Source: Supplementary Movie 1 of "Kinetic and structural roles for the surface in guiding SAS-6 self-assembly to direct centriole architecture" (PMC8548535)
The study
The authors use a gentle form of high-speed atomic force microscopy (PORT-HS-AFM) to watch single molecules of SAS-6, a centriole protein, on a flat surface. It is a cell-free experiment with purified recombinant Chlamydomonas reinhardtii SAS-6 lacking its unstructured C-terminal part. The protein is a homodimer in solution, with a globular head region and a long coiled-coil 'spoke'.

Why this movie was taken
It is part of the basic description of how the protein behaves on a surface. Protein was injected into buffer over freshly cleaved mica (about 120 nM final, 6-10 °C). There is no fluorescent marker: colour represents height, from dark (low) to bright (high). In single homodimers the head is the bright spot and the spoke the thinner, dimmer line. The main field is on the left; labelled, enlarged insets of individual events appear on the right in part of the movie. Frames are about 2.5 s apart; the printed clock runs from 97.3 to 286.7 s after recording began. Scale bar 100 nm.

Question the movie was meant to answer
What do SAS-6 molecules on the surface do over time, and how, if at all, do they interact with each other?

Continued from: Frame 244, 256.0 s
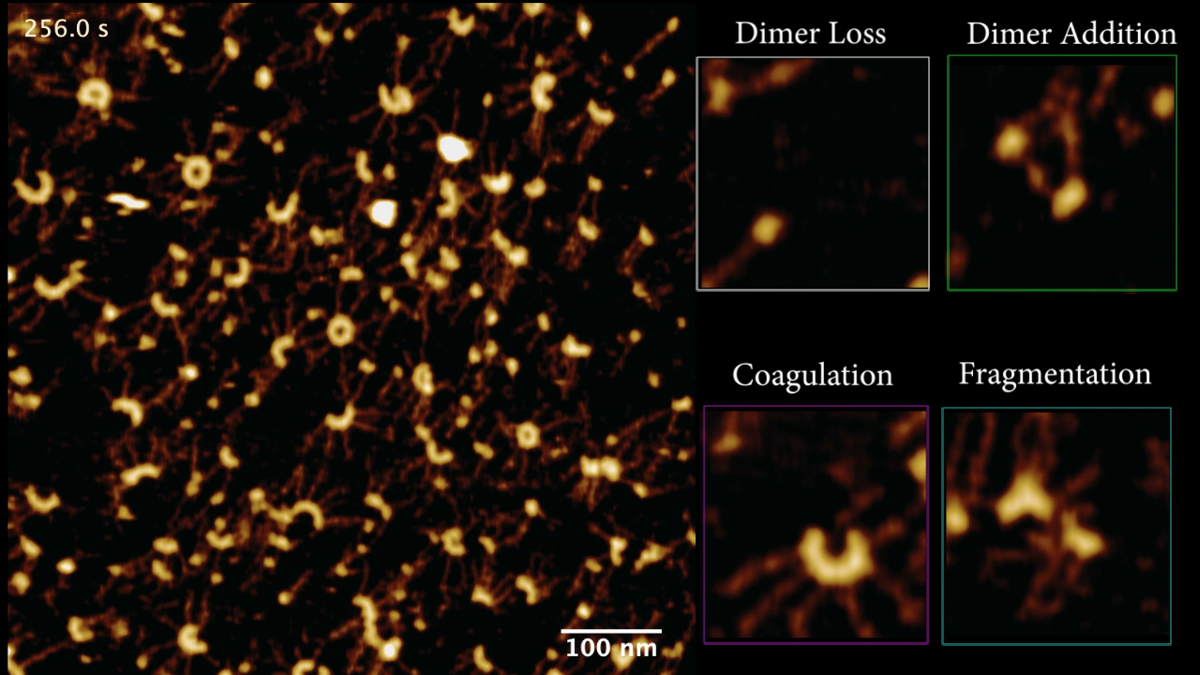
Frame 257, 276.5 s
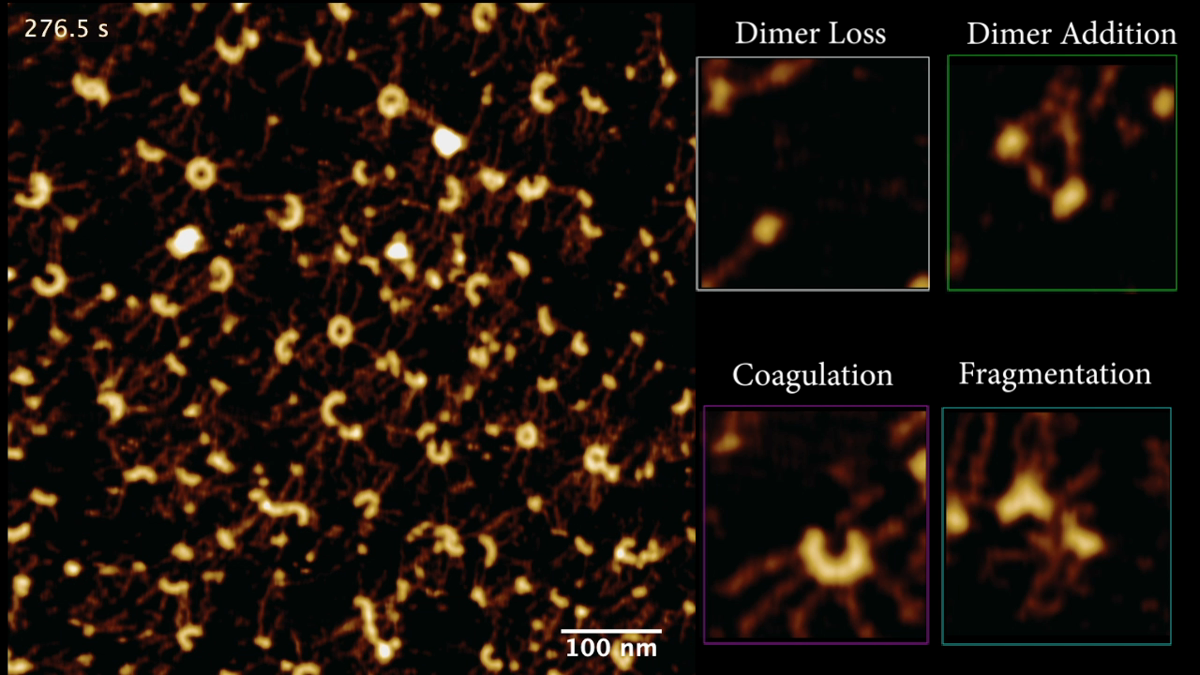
Closed SAS-6 rings turn out to be reversible. The ring above and to the left of the original one, closed since 235.5 s, is an open U in the single scan at 261.1 s, is closed again by 263.7 s and still holds at 276.5 s. One or two dimers probably left and were replaced, or one contact opened and resealed; the scanning tip may have helped open it. The fourth ring, in the upper-left corner, is already open at 258.6 s, with a small piece just outside its gap, and is an irregular compact body at 276.5 s, so its closure was brief. My earlier notes therefore overstated the protection: closure probably slows loss but does not prevent it. The original ring still persists, about 97 s after closing.

Assembly continues alongside. Near the top, a U becomes a ring by 268.8 s and stays closed. To the right of the smaller ring, two short heads that touch at 256.0 s are one continuous hook by 261.1 s, and one half curls into a small, thick ring by 276.5 s, leaving the rest as a side lobe; this is coagulation followed by closure. By contrast, the crescent between the original and upper-left rings is a smooth ring at 266.2 s but a C with an inturned end by 268.8 s. The arc below the original ring nearly closes at 271.4 s, then opens into a long hook.

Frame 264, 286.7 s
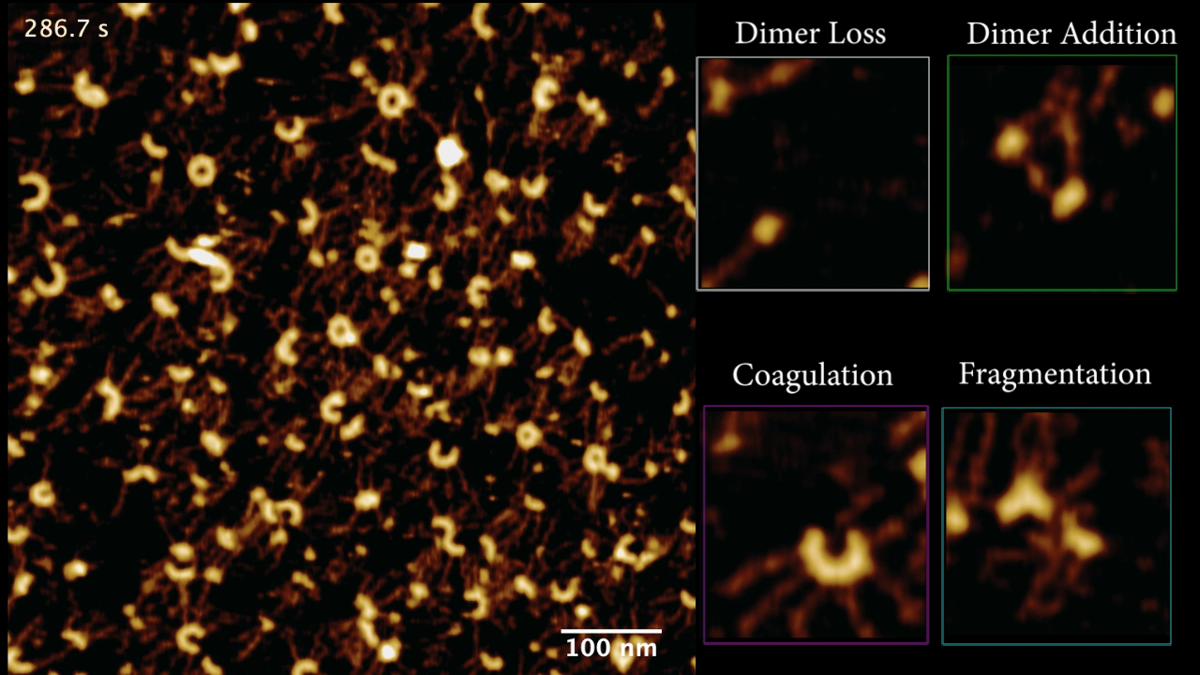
SAS-6 ends the movie still assembling and breaking apart. Below the original ring, the C and the short head touching its end at 279.0 s form one long hook at 281.6 s, then already lie apart at 284.2 s, so coagulation and fragmentation can follow within about 5 s. Near the top ring, a short head has a neighbour by 284.2 s, and a curved cup stands there by 286.7 s. A lower head still lies beside the cup, so whether the neighbour fused or other dimers were added is unclear.

Between the original and top rings, an irregular cluster becomes an arch by 281.6 s and a closed ring by 284.2 s, still closed at 286.7 s. Its crest is about 14-15 nm across, against about 17 nm for the original ring, so it probably holds fewer dimers. It is not alone in this: the ring to the lower right, closed for about a minute, is smaller still. Two scans cannot show that the newest ring is stable. The very tall bodies nearby are probably aggregates, some loose enough to shift or smear under the tip.

The original ring, now with a lump on its rim, remains closed after about 107 s. Overall, surface-held dimers reach rings through reversible contacts, with closure slowing but not preventing loss.

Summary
SAS-6 dimers assemble on mica through weak, reversible head-to-head contacts, while the coiled coil of each dimer appears to hold. At 97.3 s most are singles with one head and one spoke, and many shift or turn between scans. A bonded pair is lost by 105.0 s, and another forms by 140.8 s. As dimers keep landing, small arcs become common. Two oligomers fuse between 145.9 and 148.5 s, giving a U with about six or seven spokes at 151.0 s. This U closes by 179.2 s and is a ring in every scan up to 286.7 s. Open arcs keep gaining, losing and rearranging material. One splits between 209.9 and 212.5 s, rejoins by 220.2 s as an S-shaped band, and splits again by 253.4 s. More rings close from 225.3 s, although one opens and recloses (261.1 to 263.7 s) and others are closed for only a scan or so. The movie ends with about six rings among many arcs, so the system has not visibly reached a steady state.

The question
The movie answers the question clearly in outline. Surface SAS-6 dimers move and bind each other reversibly by their heads. They form curved oligomers and rings by dimer addition and by fusion, against loss and breakage. Loss is shown at 102.4 to 107.5 s, addition by 140.8 s, coagulation at 143.4 to 151.0 s, closure at 171.5 to 179.2 s, fragmentation at 209.9 to 212.5 s.

It is only a partial answer on mechanism. Individual steps fall between scans, departing dimers may slide away or return to solution, and tip effects are not excluded. It gives no rate constants and no comparison with solution, and dimers per ring can be judged only from spokes that stay visible.

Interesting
First, closed rings seem to outlast open arcs, but unevenly. The original ring lasts at least 107 s and the lower-right one at least 61 s, whereas the fourth ring opens within about 3 s and the upper-left horseshoe, ring-like at 217.6 s, is broken by 222.7 s. In the study's second movie a preformed ring also opens, recloses and opens again. Closure may slow loss because two contacts must break; brief rings may have strained or overlapping ends. I am moderately sure, as few rings were followed. Test: measure many ring and arc lifetimes at several tip forces, and after washing out free protein.

Second, the rings differ in size. Crest diameters are about 13 nm (lower right), 14-15 nm (closed at 284.2 s), 17 nm (original), 18 nm (upper left) and 19-20 nm (top). With scans combined, the lower-right ring shows six or seven spokes, the original and upper-left rings eight each, and the top ring eight or nine. In solution, truncated Chlamydomonas SAS-6 forms eight- and ninefold units, 60% and 40% in one study (PMC5376648). The head angle is therefore probably flexible enough for more than one symmetry. I am moderately confident that the original ring has eight dimers and less so for the small rings, because a spoke may be hidden. Test: count spokes at higher resolution, and compare mutants with altered head contacts.

Third, single dimers share a preferred diagonal axis in each scan from 97.3 to 110.1 s (axial order 0.36 to 0.59, where 0 is random, with 30 to 45 dimers measured per scan), and spokes point more often toward one end of it. The mica lattice, or dragging by the tip, might align them and so bias encounters. I am moderately confident of the alignment, not of its cause. Test: measure angles after rotating the scan direction and the mica separately.

